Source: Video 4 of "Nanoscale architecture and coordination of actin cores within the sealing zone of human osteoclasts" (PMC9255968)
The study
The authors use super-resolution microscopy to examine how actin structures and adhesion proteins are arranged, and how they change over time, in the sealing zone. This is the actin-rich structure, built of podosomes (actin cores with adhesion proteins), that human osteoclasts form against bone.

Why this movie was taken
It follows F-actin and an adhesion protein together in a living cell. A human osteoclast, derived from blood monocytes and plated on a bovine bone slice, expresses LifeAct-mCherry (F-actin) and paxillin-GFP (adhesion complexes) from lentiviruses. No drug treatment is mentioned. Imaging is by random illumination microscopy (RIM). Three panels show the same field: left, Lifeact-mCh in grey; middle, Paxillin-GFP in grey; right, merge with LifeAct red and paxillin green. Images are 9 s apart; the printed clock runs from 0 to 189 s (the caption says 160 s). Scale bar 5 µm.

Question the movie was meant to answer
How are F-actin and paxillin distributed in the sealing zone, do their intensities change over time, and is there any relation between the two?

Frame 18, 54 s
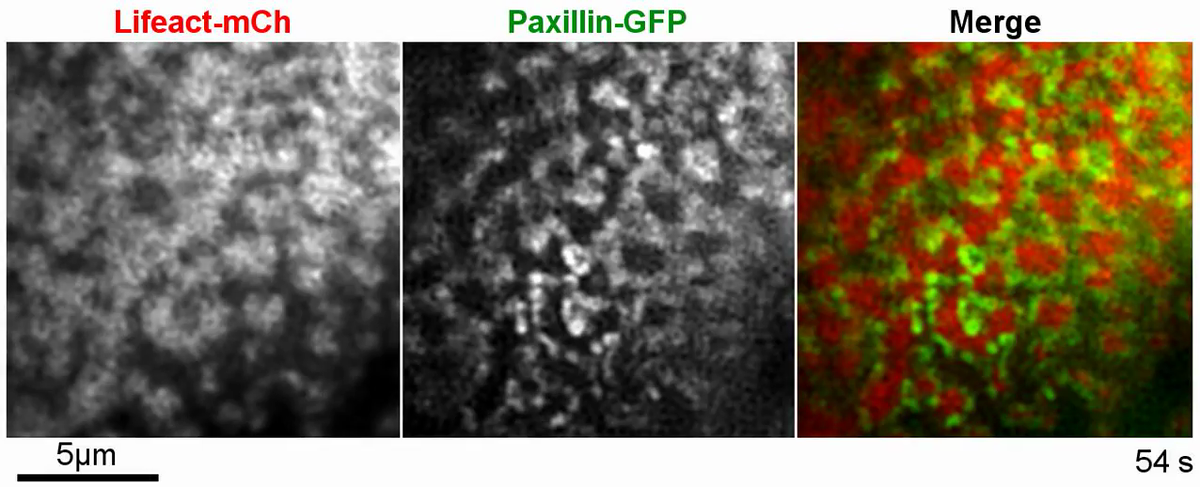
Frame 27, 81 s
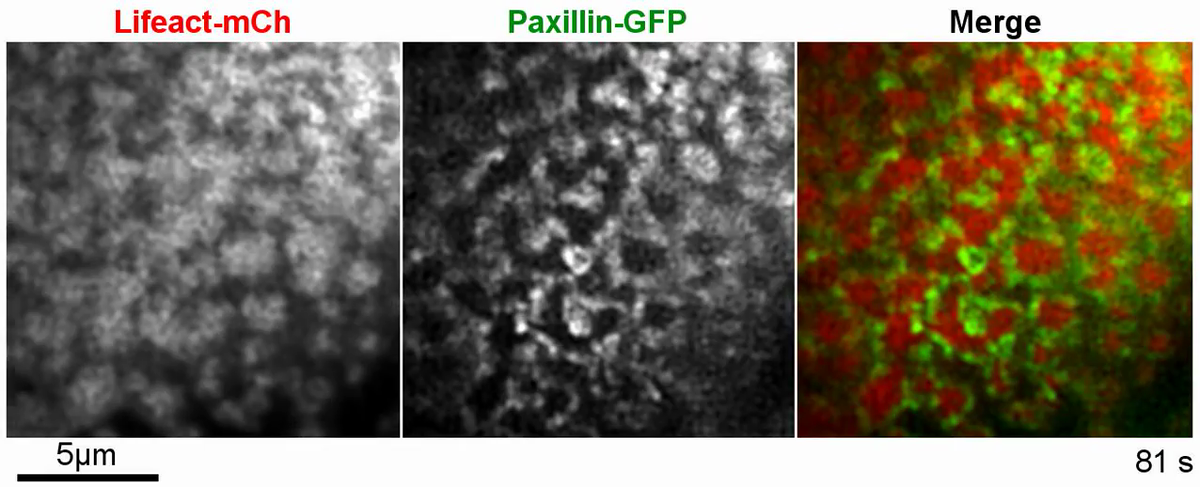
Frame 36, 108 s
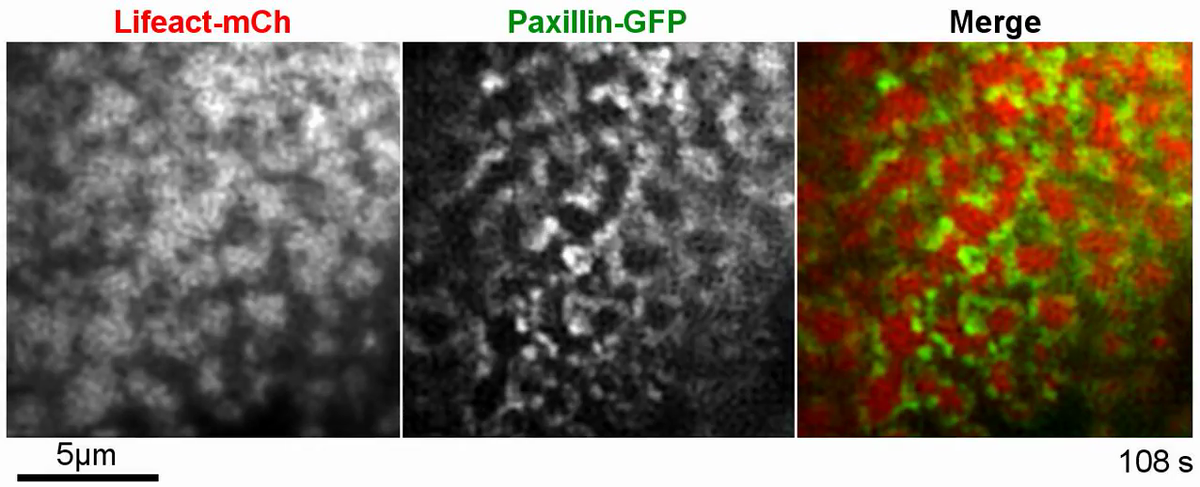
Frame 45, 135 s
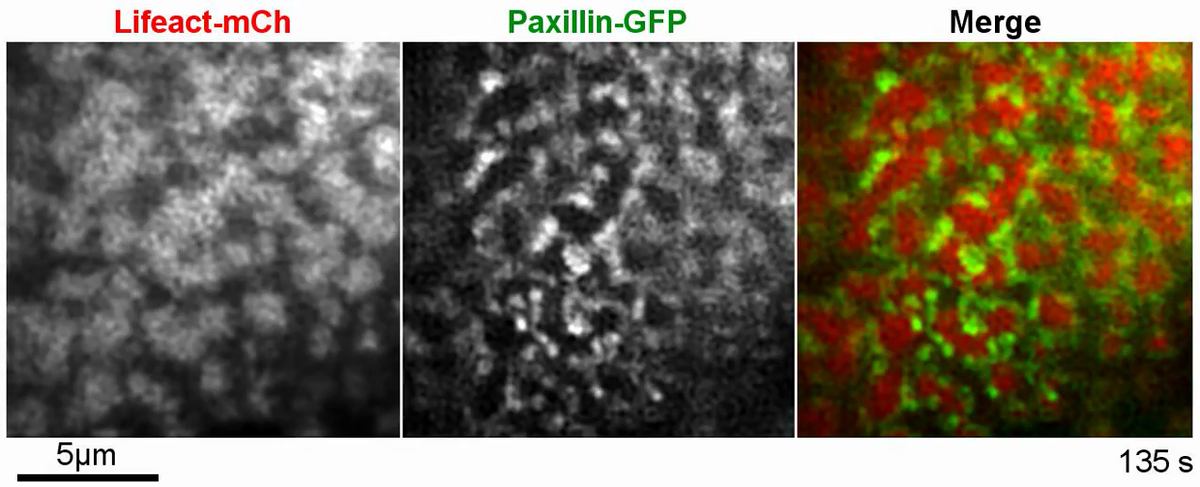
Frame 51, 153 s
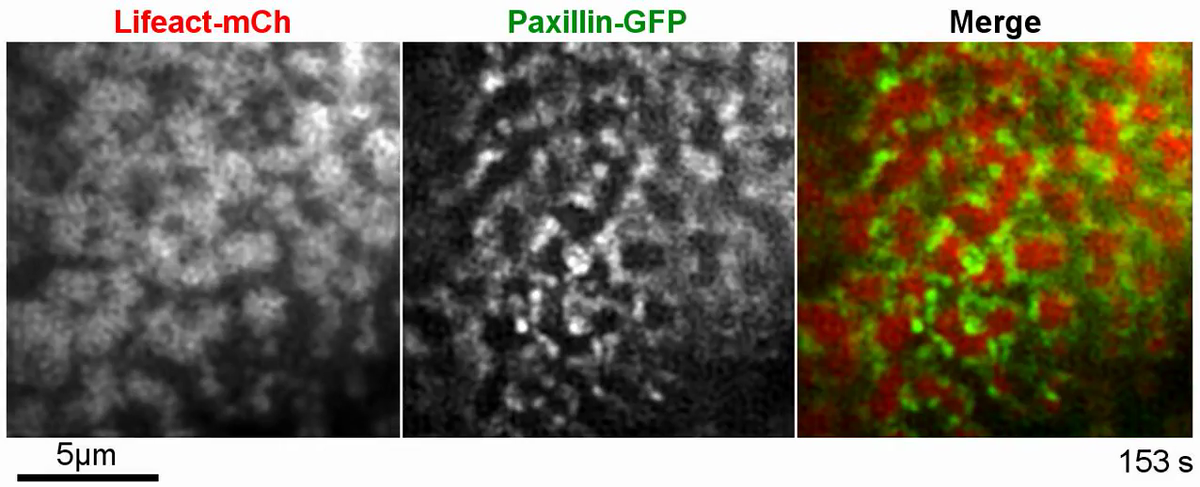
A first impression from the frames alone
A multi-core region loses both proteins, then rebuilds its adhesion bar in the same place. Seen: F-actin and paxillin decline together across several patches to a low near 63-72 s and recover by about 126-144 s. The long bar returns at its old position and orientation. Inference: groups of cores may weaken and recover as a domain, with a remaining mark (integrin, matrix or bone relief) guiding reuse. The time from loss to recovery is similar to the 2-4 min podosome half-lives reported on glass, so this may be one collective cycle rather than independent turnover. A slow local focus change is the main alternative, though LifeAct detail did not obviously blur as it dimmed.

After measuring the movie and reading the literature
Adhesion bar dims and brightens without ever disappearing
In one bone-eating cell, a patch of several actin cores and the adhesion protein around them dimmed and recovered over about two minutes, but the one adhesion bar beside it only faded by about half and stayed in place, so it was not lost and rebuilt.

The sealing zone is made of podosomes, actin cores surrounded by adhesion proteins. The first reader proposed that a region about 5 µm wide loses F-actin and paxillin together, then rebuilds a paxillin bar in its old place, perhaps guided by a remaining mark. The evidence is one event and one bar in one cell. The decisive tests of the cause, an inert volume marker and an integrin channel, cannot be run.

The regional dip is real. In a patch above the bar both proteins fall by about 35-40% to a minimum at 63-72 s and recover by about 126 s, r=0.90. The connected area in which both fall by more than 20% is 8.75 µm2, about 4.6 by 4.2 µm and cut by the frame edge. Drift, repeated frames and saturation do not explain it.

The bar is not lost. Its contrast drops to about half, stays in the top 5% of positions in all 22 images, and correlates at 0.88 or better with its first shape. Only 0.6% of 310 random patches do as well. It dims again at 162 s and returns. Something that persists needs no rebuilding, although what holds it in place is untested.

Whether the region acts as one unit is mixed. Paxillin minima cluster at 54-76 s (61% of dipping sites), which favours the reader. LifeAct minima do not (32%, with 39% at 115-160 s). The bar and the core beside it are first lowest at 36 s, and that core is bright at 63 s.

I favour local, partly synchronised fluctuation of neighbouring cores and their adhesions (about 70%). Against it, the dip is larger than any in the other three movies, which show LifeAct only over time, and fine-scale LifeAct-paxillin correlation is weak (0.27). A local height change (about 25%) remains open: bar and flank dim in proportion and LifeAct loses detail, though paxillin does not blur. Histogram matching of actin means only relative change is known.

The source paper already plots this event in Fig 5C and describes synchronised multi-core islets. The curves labelled core 2 match circle 1, not circle 2, so that label looks misplaced; the orange pair is unresolved. In-phase oscillation (PMC10202956) and persistent integrin frameworks (PMC4179490) are known in dendritic cells.

What is left is small: one paxillin bar on bone kept its place while its content halved and returned. Five of 48 other regaining paxillin peaks sank to background first, and ten peaks never regained, so persistence is not general.

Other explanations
1) Local height or focus change (about 25%). For: bar/flank ratio steady at 1.87-2.26; LifeAct fine structure in the upper left falls from about 0.2 to 0.1 from 54 s; paxillin minima bunch at 54-76 s. Against: that fine-structure loss lasts to about 117 s, after intensity returns; paxillin sharpness is unchanged at the dip (0.174, 0.163 against 0.164); bar width is steady; the core beside the bar is bright at 63 s. Deciding test, an inert marker, cannot be run.

2) Display or bleach correction alone (under 5%). A global monotone mapping cannot dip one patch while the rest rises, but can exaggerate it.

3) The bar truly lost, then rebuilt on an integrin, matrix or bone-relief mark (about 3%). Contrast stays >=50%. A mark that keeps the bar in place is not excluded; it is untested.

4) One collective cycle of the whole 5 µm area: supported in part for paxillin (61% of minima at 54-76 s), not for LifeAct (32%). It overlaps with the best explanation, which allows groups of cores.

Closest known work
PMC9255968 (source, opened): nearest; plots this event for one core. Left over: the bar keeping place and shape, and the spread of LifeAct minima.

PMC10202956 (opened): LifeAct and vinculin in dendritic-cell podosomes oscillate in phase over minutes, neighbours correlated and distant pairs not. Different cell, protein and substrate.

PMC4179490 (opened): beta2 integrin is a persistent framework hosting repeated core formation at the same or adjacent sites in dendritic cells. Nearest to the 'mark' idea; integrin, not paxillin.

PMC3230604 (opened): sealing-zone growth depends on micrometre-scale adhesive continuity; cites unpublished work that podosomes nucleate in paxillin-rich areas.

PMC5979552 (opened): sealing-zone review; no such event in the passages read.

PMC5062568 (abstract only): correlated flow of F-actin, vinculin and talin in podosome clusters.

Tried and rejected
Drift, repeats and saturation: excluded. Blur test: positive in LifeAct, negative in paxillin. First percentile table included the white margin, redone. My analysis crop in checks lacked the top 36 px; area, timing and distance curves were redone on the full field, enlarging the joint area from 6.2 to 8.75 µm2 and weakening my earlier claim that the region is not collective. Video 2 autocorrelation gave NaN, repaired, but its trough near 120-130 s is partly forced by the 300 s baseline and is not used as a period. Treating the bar as typical of all paxillin structures was tested and not supported.

